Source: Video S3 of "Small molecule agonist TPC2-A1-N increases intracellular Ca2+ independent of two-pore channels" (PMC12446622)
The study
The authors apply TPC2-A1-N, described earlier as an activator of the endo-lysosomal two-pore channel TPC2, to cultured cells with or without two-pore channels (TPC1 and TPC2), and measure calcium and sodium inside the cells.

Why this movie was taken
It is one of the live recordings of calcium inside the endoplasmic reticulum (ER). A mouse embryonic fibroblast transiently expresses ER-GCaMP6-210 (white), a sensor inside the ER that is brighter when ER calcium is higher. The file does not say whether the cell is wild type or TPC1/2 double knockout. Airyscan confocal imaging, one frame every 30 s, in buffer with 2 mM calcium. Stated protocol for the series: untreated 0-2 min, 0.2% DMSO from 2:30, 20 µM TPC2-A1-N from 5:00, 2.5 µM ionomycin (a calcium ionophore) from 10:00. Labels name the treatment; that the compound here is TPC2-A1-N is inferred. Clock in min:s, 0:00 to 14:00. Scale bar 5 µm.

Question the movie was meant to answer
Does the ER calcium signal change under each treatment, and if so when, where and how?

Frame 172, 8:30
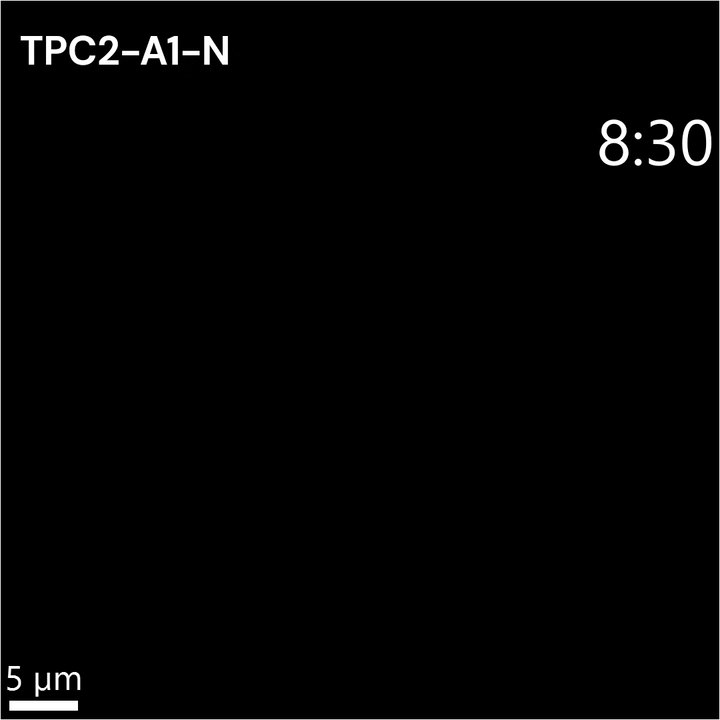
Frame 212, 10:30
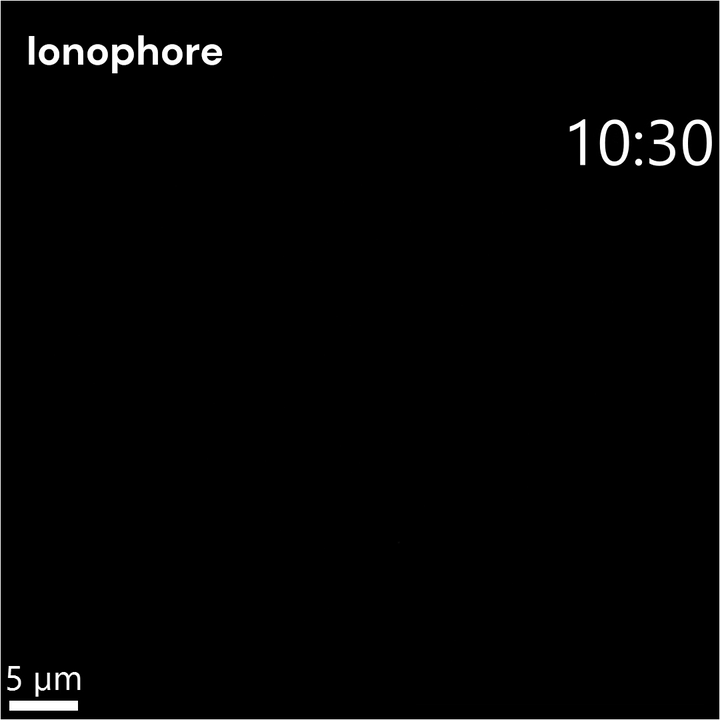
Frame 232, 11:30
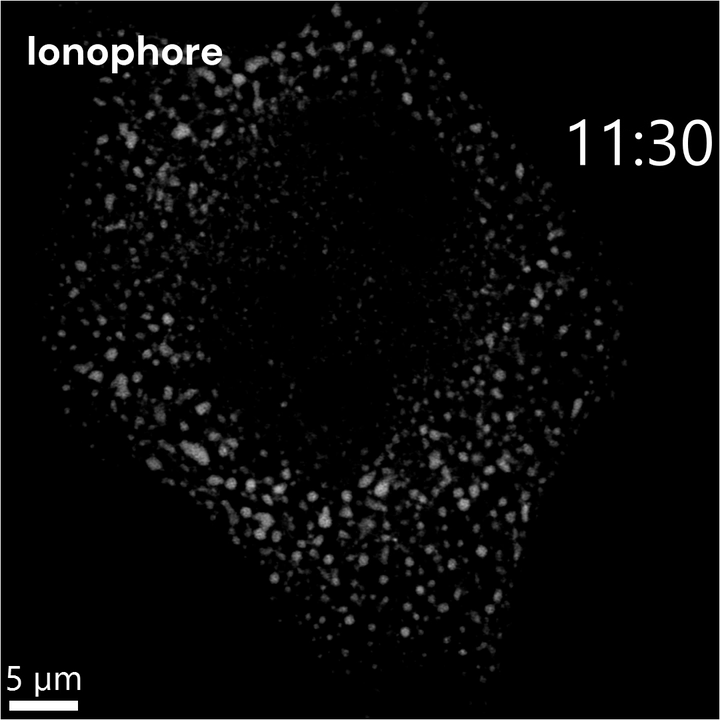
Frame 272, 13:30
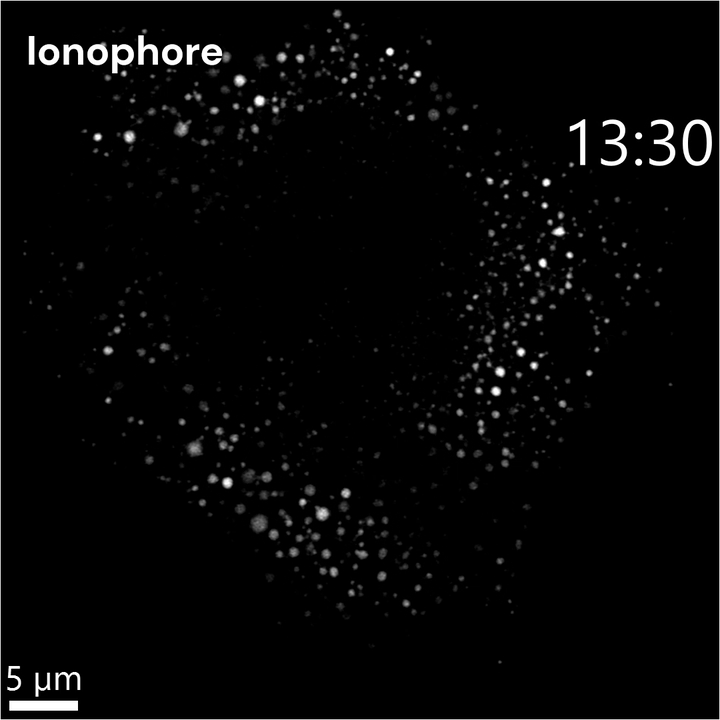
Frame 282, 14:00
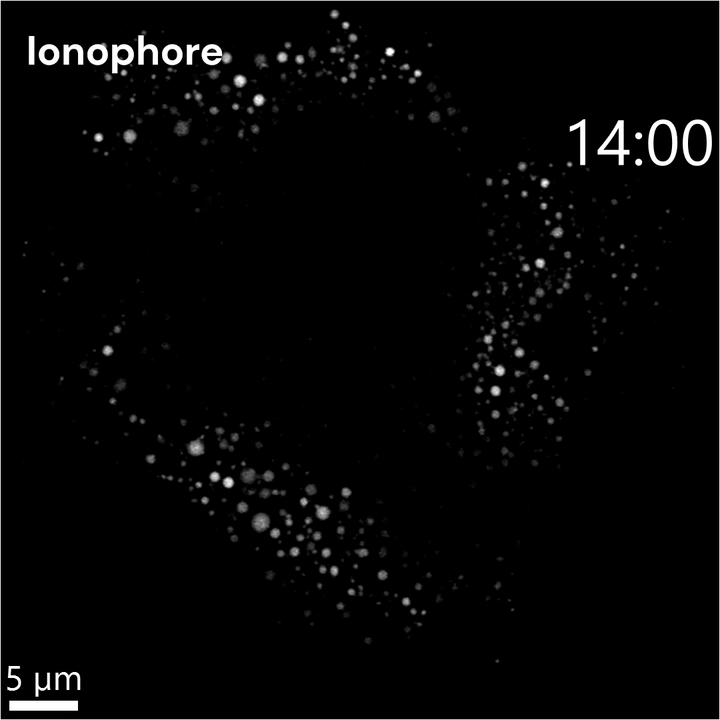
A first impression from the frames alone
Large ER bodies return irregular and relax to spheres within about a minute, so they probably formed recently, not during the compound phase. Seen: at 11:30 many returning bodies are oval, angular or lobed. By 12:30 most are round, including the bean-shaped one below the nuclear region. The spots at 6:30 were already rounded but clearly smaller. Inference: membrane that relaxes this fast should have become spherical long before 11:30 if these bodies had existed since 6:30. The ER may therefore vesiculate in two stages: small beads under TPC2-A1-N, then swelling, merging or a second fragmentation in the dark interval or after ionomycin. The notes treat it as one continuing process.

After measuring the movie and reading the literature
Irregular ER bodies round up within thirty seconds
In one of two wild-type cells filmed, the endoplasmic reticulum came back into view after ionophore as separate, often irregular lumps that were mostly round 30 seconds later; when and why they formed was not visible.

The marker and single-treatment cells that would date these bodies do not exist here, so the time and cause of their formation are untested. What is seen is one wild-type fibroblast (genotype from the supplement) in which the sensor returns at 11:30 in hundreds of separate bodies, many oval or lobed.

The rounding is real and quicker than stated. Each clock point is about ten repeated frames, so only three images matter. Median axis ratio rises from 0.71 to 0.83 between 11:30 and 12:00, then to 0.86. Of 392 bodies tracked, 77% become rounder at unchanged median projected area in the first step, with no further median change in the next. Dimming and noise do not reproduce the irregular state. Elongated bodies share a weak direction (p=0.0125), similar at 12:00, too weak to explain it.

The inference is only half secure. A shape relaxing in half a minute was probably not at rest, which favours recent formation or recent release. A flaccid or tethered body could equally wait in the dark. The comparison with 6:30 is weak: spots measure 0.29 um against 0.57 um at 11:30, yet dimming 11:30 with a strong display floor gives 0.32 um, and a clipped intact network looks nearly as dot-like. Early bead positions match later bodies in 76% of tiles from 6:30 but only 50% from 7:00 and 25% from 6:00. Swellings are visible by eye at 5:30-6:00; nothing from about 8:00 to 11:00.

The other movies divide. The second wild-type cell (S1) is already round in its first ionophore image, 10:30, with no lobed stage, so the sequence is 1 of 2 wild-type cells and this counts against a general rule. Both knockout cells return as network or short tubules and look dotted over the next minute or so, though fading alone also makes the network look dotted. Two cells per genotype cannot support a genotype claim.

The source prints round bodies (Fig. 5E) but, in the passages read, treats the recordings as intensity only. Fig. S10, with this cell, could not be displayed. Ionomycin-induced ER fission is published in neurons (PMC2668765); only the brief lobed-to-round step in one fibroblast is left as new. Best reading: late fission and rounding, about 50%; earlier fragmentation with delayed rounding, about 40%.

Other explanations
(1) Fragmentation in the compound/dark phase, with bodies staying flaccid or tethered and rounding only after ionophore (about 40%). FOR: S1 round by 10:30; knobbly early ER; bead map at 6:30 matches the 11:30 body map above mismatched tiles (median NCC 0.33 vs 0.19; 76% of 21 tiles above the 90th null percentile). AGAINST or weak: the same test gives 50% of 10 tiles from 7:00 and only 25% of 24 tiles from 6:00, and shared regional density could produce it; projected area does not grow in the rounding step; 2 of 2 knockout cells keep a network. If true it breaks the reader's inference.
(2) Merging of beads into large bodies: not shown. After 11:30, 0 of 456 bodies at 12:00 covered two earlier centroids, but touching bodies are segmented as one and the test had no positive control, so this null is weak. Merging before 11:30 is untestable.
(3) Rounding as a display or motion artefact (<5%): dimming/noise and registration tests negative, weak alignment noted. Small round spots at 6:30 as display clipping: live.
(4) A true TPC genotype effect (below 10%): 2 of 2 wild type vesiculated, 0 of 2 knockout, confounded by depletion speed and calcium load.

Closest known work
Nearest opened: PMC2668765 (passages). Live imaging of neuronal ER with calcium-independent luminal markers; ER fragments into isolated vesicles within 1-10 min of glutamate, and 5 uM ionomycin triggers fission; EM shows dilated vesicles. Same: rapid ER vesiculation with ionophore. Differs: neurons, and MK-801 blocks the ionomycin effect. It cites ER structural change in non-neuronal cell lines (its refs 21-23, including HEK293 and Subramanian & Meyer 1997), which I could not open. Left as new: only the lobed-to-round relaxation within 30 s in one fibroblast after TPC2-A1-N plus ionomycin; I did not find it in the passages read. PMC6876568 (abstract only): reticulon-driven ER fission. PMC11069511 (abstract only): giant ER vesicles by hypotonic swelling. PMC7603030 (passages): HeLa ER-to-Golgi transport under calcium stress; no ionomycin ER fragmentation found in the passages returned. PMC12446622 is the source (opened).

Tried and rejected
Low-signal segmentation error (dim-plus-noise test negative). Strong scan or drift shear (near-identity registration; weak alignment, p=0.0125, remains). Inflation as the cause of rounding in the 11:30-12:00 step (area ratio 1.00, though area uses a relative threshold). Visible merging after 11:30 (none detected; sensitivity unproven). Recovering the dark interval by gain (nothing about 8:00-11:00). 6:30 spot size or roundness as proof of a first bead stage (reproduced nearly by dimming and clipping). Position matching of early beads to later bodies as proof of continuity (76%, 50% and 25% of tiles from 6:30, 7:00, 6:00). One segmentation script failed on the scale bar and was replaced; pixel size uses the approximately 70 px bar.

